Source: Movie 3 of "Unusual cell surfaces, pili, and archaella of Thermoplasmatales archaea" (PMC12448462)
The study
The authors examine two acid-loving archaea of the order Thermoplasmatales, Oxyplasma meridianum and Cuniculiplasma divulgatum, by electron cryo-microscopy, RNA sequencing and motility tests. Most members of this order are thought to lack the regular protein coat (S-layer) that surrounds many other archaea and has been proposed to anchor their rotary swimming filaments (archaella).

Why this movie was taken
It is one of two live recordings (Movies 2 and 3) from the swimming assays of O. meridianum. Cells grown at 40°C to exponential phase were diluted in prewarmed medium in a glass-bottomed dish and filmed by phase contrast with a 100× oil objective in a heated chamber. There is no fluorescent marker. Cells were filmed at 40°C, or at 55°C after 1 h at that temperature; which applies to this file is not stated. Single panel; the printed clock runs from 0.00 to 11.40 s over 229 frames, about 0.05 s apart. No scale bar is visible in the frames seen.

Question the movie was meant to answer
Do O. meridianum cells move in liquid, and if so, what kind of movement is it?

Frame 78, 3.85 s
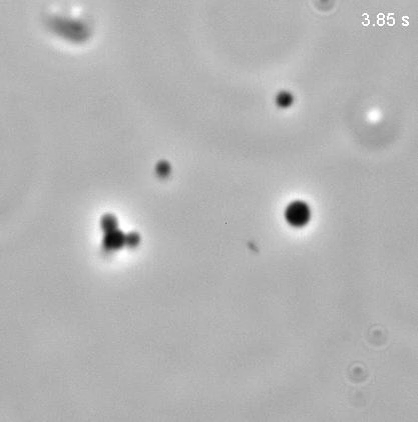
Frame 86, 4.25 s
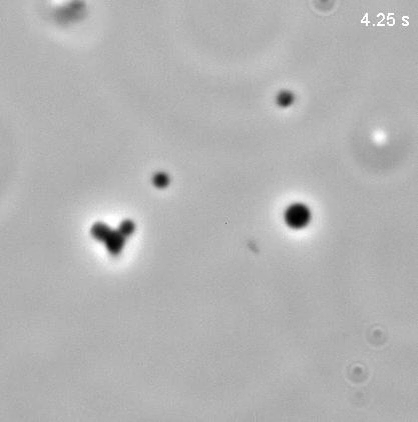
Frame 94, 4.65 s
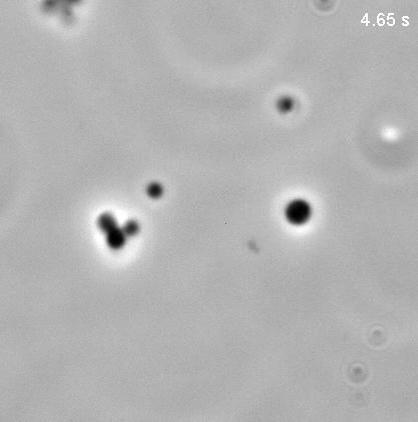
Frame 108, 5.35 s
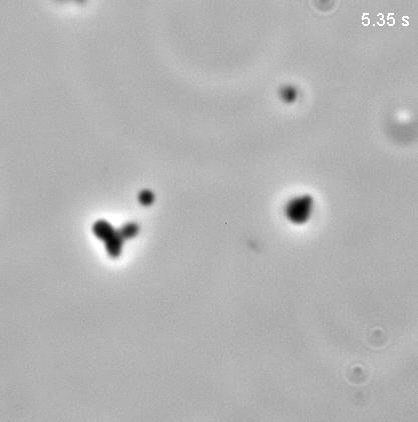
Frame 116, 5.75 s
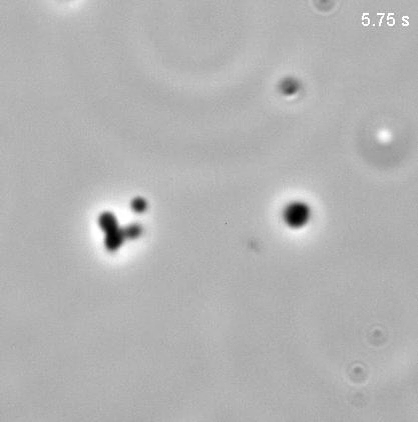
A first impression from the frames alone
Quiet, nearly straight approach to the cluster, with jitter strongly reduced before contact. Seen: from about 3.85 to 6.15 s the small cell covers roughly three of its diameters toward the cluster almost along a line. By eye from the sheets its sideways scatter is only a fraction of a diameter, and it stays in focus. Before this (0-3.6 s) the same cell zigzags with steps of one to two diameters and repeatedly fades in depth. After it leaves the lobe (from 6.5 s) large steps return at once, although it is still sharp until about 7.45 s. Established: a nearby wall slows diffusion, but lowering it several-fold needs a very small gap. Inference: for about 2 s the cell may have skimmed the glass with weak adhesion, or been linked to the cluster or glass by a thin filament and drawn or guided inward, then released. The notes call this interval hovering and wandering and treat the track as one diffusing body with added drift; a change of mobility state within one track is not considered. Part of the contrast may come from poorer localisation of defocused frames.

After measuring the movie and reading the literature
A cell's 'quiet approach' is mostly not real
One archaeal cell that seemed to go quiet and glide straight into a cell cluster shows no large drop in jitter when sharp frames are compared, although a mild slowing cannot be ruled out.

Two tests that could settle this were not possible: the cell's height above the glass was not measured, and filaments are invisible. One result also runs against my reading: even in sharp frames, the cell's raw short-lag diffusion coefficient is lower during the approach (5.6, against 9.0 before and 8.6 after; ratio 0.64, chance probability 0.08).

The question is whether one small Oxyplasma cell changed its state of motion for two seconds, quietening and gliding into a cluster before breaking free, as a tethered or wall-skimming cell might. This is one event in one cell.

The travel is real: 54 px, nearly four cell diameters, with sideways scatter of a quarter diameter. The strong quietening is not. In sharp frames the step is 4.28 px before, 4.14 during and 4.07 after; blurred earlier frames supply the excess. Once the slow drift of the whole track is removed, the coefficient ratio is 0.88, and a true fall to 0.3 or below would almost never give that. A fall by up to about half remains possible. Simulated Brownian tracks of this length contain a window at least this slow in 64% of runs.

Nor is the path unusually straight: net over path is 0.32, against 0.30 before and 0.60 after. Three in ten steps go backwards, with an 11 px retreat near the cluster. The half nearer the cluster is the livelier one.

The approach continues a drift with nearly the same velocity before and during the window, and the cell's steps do not follow the cluster's, so towing is unlikely. Objects across the field change focus at frames 73-74 and again around 80-82, as the cell sharpens. That the refocus helped create the sharp interval is inferred. The cell had also sharpened earlier on its own, and no refocus marks the end of the window.

The method detects the alternatives: the held big cell gives a coefficient of 0.1-0.5, and three directed segments in Movie 2, probably one cell, give straightness 0.85-0.90. Eight undirected Movie 2 tracks have 3.4-6.5, much like the approach, so mild wall drag would be unremarkable.

The source paper does not report the event. Passive diffusion of warm cells follows known physics (PMC9069135). Verdict: one ordinary drifting cell. The claimed large change of state is not there; a brief loose hold in frames 78-101 is possible but unnecessary.

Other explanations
1. A real but mild fall in mobility from ordinary wall drag (about 30%, may coexist with the best explanation). For: ratio 0.64 raw; sharp at the focus of held cells; 8 of 8 undirected in-focus Movie 2 tracks with rms above 5 px have D 3.4-6.5. Against: ratio 0.88 without drift; D 7.8 in the second half while still sharp. Test needed and impossible here: height measurement.
2. Filament tether or towing by the cluster (about 3%). Against: same velocity before; step correlation with the cluster core -0.04 and -0.14; 11 px retreat. A slack tether is not excluded; filaments are invisible here, and no sheared or killed cells were filmed.
3. Weak adhesion (about 4%). Against: held objects here have D 0.1-1.0 (big cell, cluster core) and 2.0-4.1 (upper small cell). The first-half D of 3.8 overlaps that upper cell, so brief loose holding is not excluded.
4. Swimming toward the cluster (about 3%). Positive control: 3 of 3 directed Movie 2 segments, straightness 0.85-0.90, about 11-12 px rms per 0.1 s. These are probably one cell, the one in Supplementary Fig. 15A (inference from positions and times). This cell does not resemble it. Its whole-track y drift, 1.37 +/- 0.27 px/frame, is unexplained (flow, convection or weak propulsion).
5. Tracking noise: rejected for the approach. Defocus bias may inflate the blurred earlier frames.

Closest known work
PMC9069135 (opened, passages): non-motile bacteria in warm liquid diffuse as Stokes-Einstein predicts; it gives 0.30 um2/s for a 1 um cell at 33°C and controls for thermal currents. Same: passive cells, covariance estimator, drift as a confounder. Differs: B. subtilis, away from walls, many cells.
PMC12423643 (opened, passages): bacteria and two haloarchaea tracked in 3D near surfaces; Brownian motion makes slow archaeal tracks 'crooked'. Differs: swimmers, measured height.
PMC12448462 (source, opened): swimming claimed, no such event.
Searches on hindered diffusion gave no archaeal case; wall drag itself is established physics. Nothing is left as new.

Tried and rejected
My first draft said the contrast vanishes at matched focus. Rms steps agree, but raw D does not fully (ratio 0.64), so that was narrowed and 'artefact' replaced by 'not real'. It also counted three swimming segments as several swimmers; they are probably one cell. A second tracker agreed (quadratic minimum: 9.5, 5.65, 8.4). Very strict sharpness (<50) leaves only 9 earlier steps (D 6.4 before, 5.9 approach, 3.9 after), too few to rely on. In Movie 2, 2 short tracks (15 points; D 1.1 and 0.6, 74 and 230 px from listed held cells) were not inspected and could be briefly held cells; a 28-point track with D 15.4, straightness 0.60 is unclassified. No zero frame difference, so no exact duplicates. Movie 3 has no scale bar and its temperature is not stated, so no um2/s value is claimed.

